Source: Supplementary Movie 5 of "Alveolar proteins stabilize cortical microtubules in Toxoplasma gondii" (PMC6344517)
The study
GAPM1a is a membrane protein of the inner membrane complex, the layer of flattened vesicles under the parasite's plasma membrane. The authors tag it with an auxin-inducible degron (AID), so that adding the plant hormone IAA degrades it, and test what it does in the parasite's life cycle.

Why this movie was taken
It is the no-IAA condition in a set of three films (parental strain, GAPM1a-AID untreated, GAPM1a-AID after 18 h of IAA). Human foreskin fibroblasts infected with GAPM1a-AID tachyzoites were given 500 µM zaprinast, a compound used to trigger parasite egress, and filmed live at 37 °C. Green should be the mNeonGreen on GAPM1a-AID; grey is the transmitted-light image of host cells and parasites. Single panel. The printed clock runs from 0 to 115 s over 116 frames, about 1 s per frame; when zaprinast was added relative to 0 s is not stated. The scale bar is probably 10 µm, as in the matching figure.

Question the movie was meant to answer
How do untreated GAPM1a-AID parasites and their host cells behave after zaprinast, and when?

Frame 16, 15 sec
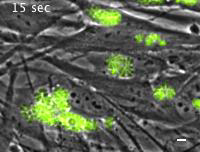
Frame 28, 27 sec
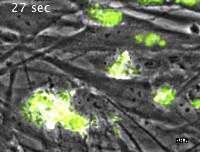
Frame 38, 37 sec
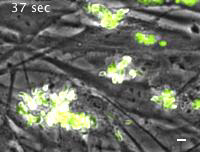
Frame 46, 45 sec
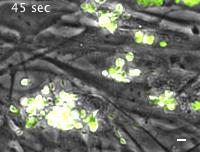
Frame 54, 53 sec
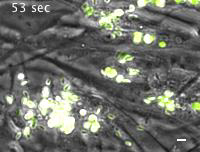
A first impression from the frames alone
Vacuole activation seems to spread outward from the first cluster, with one nearby vacuole skipped. Seen: first loosening runs at about 7 s (small cluster), 13-15 s (adjacent large mass), 15-19 s (rosette), 22-25 s (vacuole beside the other nucleus), 24-26 s (uppermost and three-part) and 44-49 s (upper edge). This order roughly follows distance from the first cluster. If the bar is 10 µm, the apparent front moves at a few µm/s. The rightmost vacuole is no farther away than several responders yet holds to about 114 s. Inference: a drug-mixing front could do this, but so could a neighbour signal released by egressing vacuoles or permeabilised hosts (ions, acid, nucleotides). The skipped vacuole could then be a different stage or a separate host. With about seven vacuoles, chance ordering is a real possibility.

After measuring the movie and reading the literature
Parasite groups stir in order across one field
In one film of three, groups of Toxoplasma parasites given an exit-triggering drug begin to stir roughly in order of distance from the first group, but the cause is untested, the order is absent in the parental-strain film, and the group said to be skipped was not skipped.

The cause of the order cannot be tested here: no tracer shows when the drug arrived, and the paper does not say where it was added. The one test available, repeat in the parental film, came out against a general spread.

Toxoplasma leaves its host cell when its calcium and cGMP signalling is switched on, and zaprinast does this to every vacuole in a dish. The question is whether one vacuole's exit also helps to set off the next.

In this field, and in 1 of 3 films, vacuoles do start in order. The first sustained change comes at 12 s in the tail cluster, 15-16 s in the adjoining mass, 17 s in the rosette, 20 s beside the other host nucleus, 27-28 s in three more distant groups and 36-40 s at the upper edge. Onset follows distance at every threshold (rho 0.95-0.98), without drift. These regions are only seven separate clusters, where rho is 0.81 (p = 0.03) and a plane gives p = 0.008.

The skipped vacuole was not skipped. Cut by the frame edge, it crosses the threshold at 27 s, then whitens; only a parasite's emergence waits until about 114 s.

A straight sweep fits the seven clusters about as well as an outward spread, while distance predicts held-out regions better. Parasite-free areas give no clean answer. Their steepest change is earlier toward the bottom, but their first change is early at the top as well, they correlate weakly with distance from the tail, and they do not predict the vacuole beside them. One early patch at lower right lies near the tail, so it suits either reading.

In the parental film a cluster is already egressing at 0 s, yet the nearest region responds at 24 s and farther ones at 12-16 s (rho -0.29). That is evidence against a strong neighbour effect, although the regions were boxed by hand and the nearest is mostly host cell. The IAA film has too few parasite masses.

The paper shows the stagger in Fig. 3d without comment. The nearest paper opened reports an immediate calcium rise in all control parasites after zaprinast; only the distance order in one field is left as new.

Movie and figure disagree about twofold in clock and nearly threefold in bar length, so no speed should be quoted. I put uneven drug arrival plus variable latency at 55%, chance at 30% and a neighbour signal at about 10%.

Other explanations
(1) Chance order among independently delayed clusters: about 30%. For: 7 clusters in 1 movie, pattern picked after viewing, absent in Movie 4. Against: permutation p 0.03 radial, 0.008 planar in this field. (2) Neighbour signal from egressing vacuoles or lysed hosts: about 10%. For: rho 0.95-0.98 across thresholds, radius better than plane on held-out regions, background weakly correlated with distance from the tail, and acid stimulates motility and microneme secretion (PMC4223073). Against: absent in Movie 4, where a cluster already egressing at 0 s does not bring on its nearest region early (48 px, 24 s, against 12 s for regions 63 and 141 px away), though that nearest region is mostly host cell; the mass starts moving (12 s) before the tail whitens or releases parasites (about 17-20 s), though ions could leak earlier. Direct tests cannot be run. (3) Size or stage alone: about 5%. Size rho about -0.4, and the smallest complete cluster is first, but the small three-part group is late. (4) Drift or splice as the cause: excluded for drift, no frozen frames seen; edge cropping and codec blocks do limit the edge vacuoles and background measures.

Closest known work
Nearest, opened: PMC4850295 (passages): zaprinast gives a fast Ca2+ peak in all vehicle-treated parasites and about 90% of vacuoles egress within 30 min. Same drug and staggered egress; no position analysis in the passages read. What is left as new is only the distance order in one field. Opened: PMC4223073 (passages): acid activates motility and microneme secretion, and pH-neutralising agents suppress induced egress; a possible mediator, not shown between vacuoles. PMC6532924 (passages): phosphatidic acid in the vacuole coordinates natural egress; not between hosts. PMC9113570 (keyword passages): vacuole acidification at egress; no neighbour effect found. PMC7763550 (keyword passages): host GNAQ affects egress; no neighbour timing. Not opened: PMC8382974 (abstract): added H2O2 triggers Ca2+ flux and egress. No paper mapping egress onset against distance was found; this is a limited open-access title and abstract search.

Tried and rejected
Background change time as a map of drug arrival: noisy, the two measures disagree at the top of the field, and neither predicts adjacent vacuoles. Plane against radius: undecided, each wins one comparison. Size as the ordering variable: not sufficient. Rightmost vacuole as an exception: rejected. Front speed: not trusted. First Spearman p values on nine regions overstated independence and were replaced by seven clusters, which lowered rho from 0.95-0.98 to 0.81.

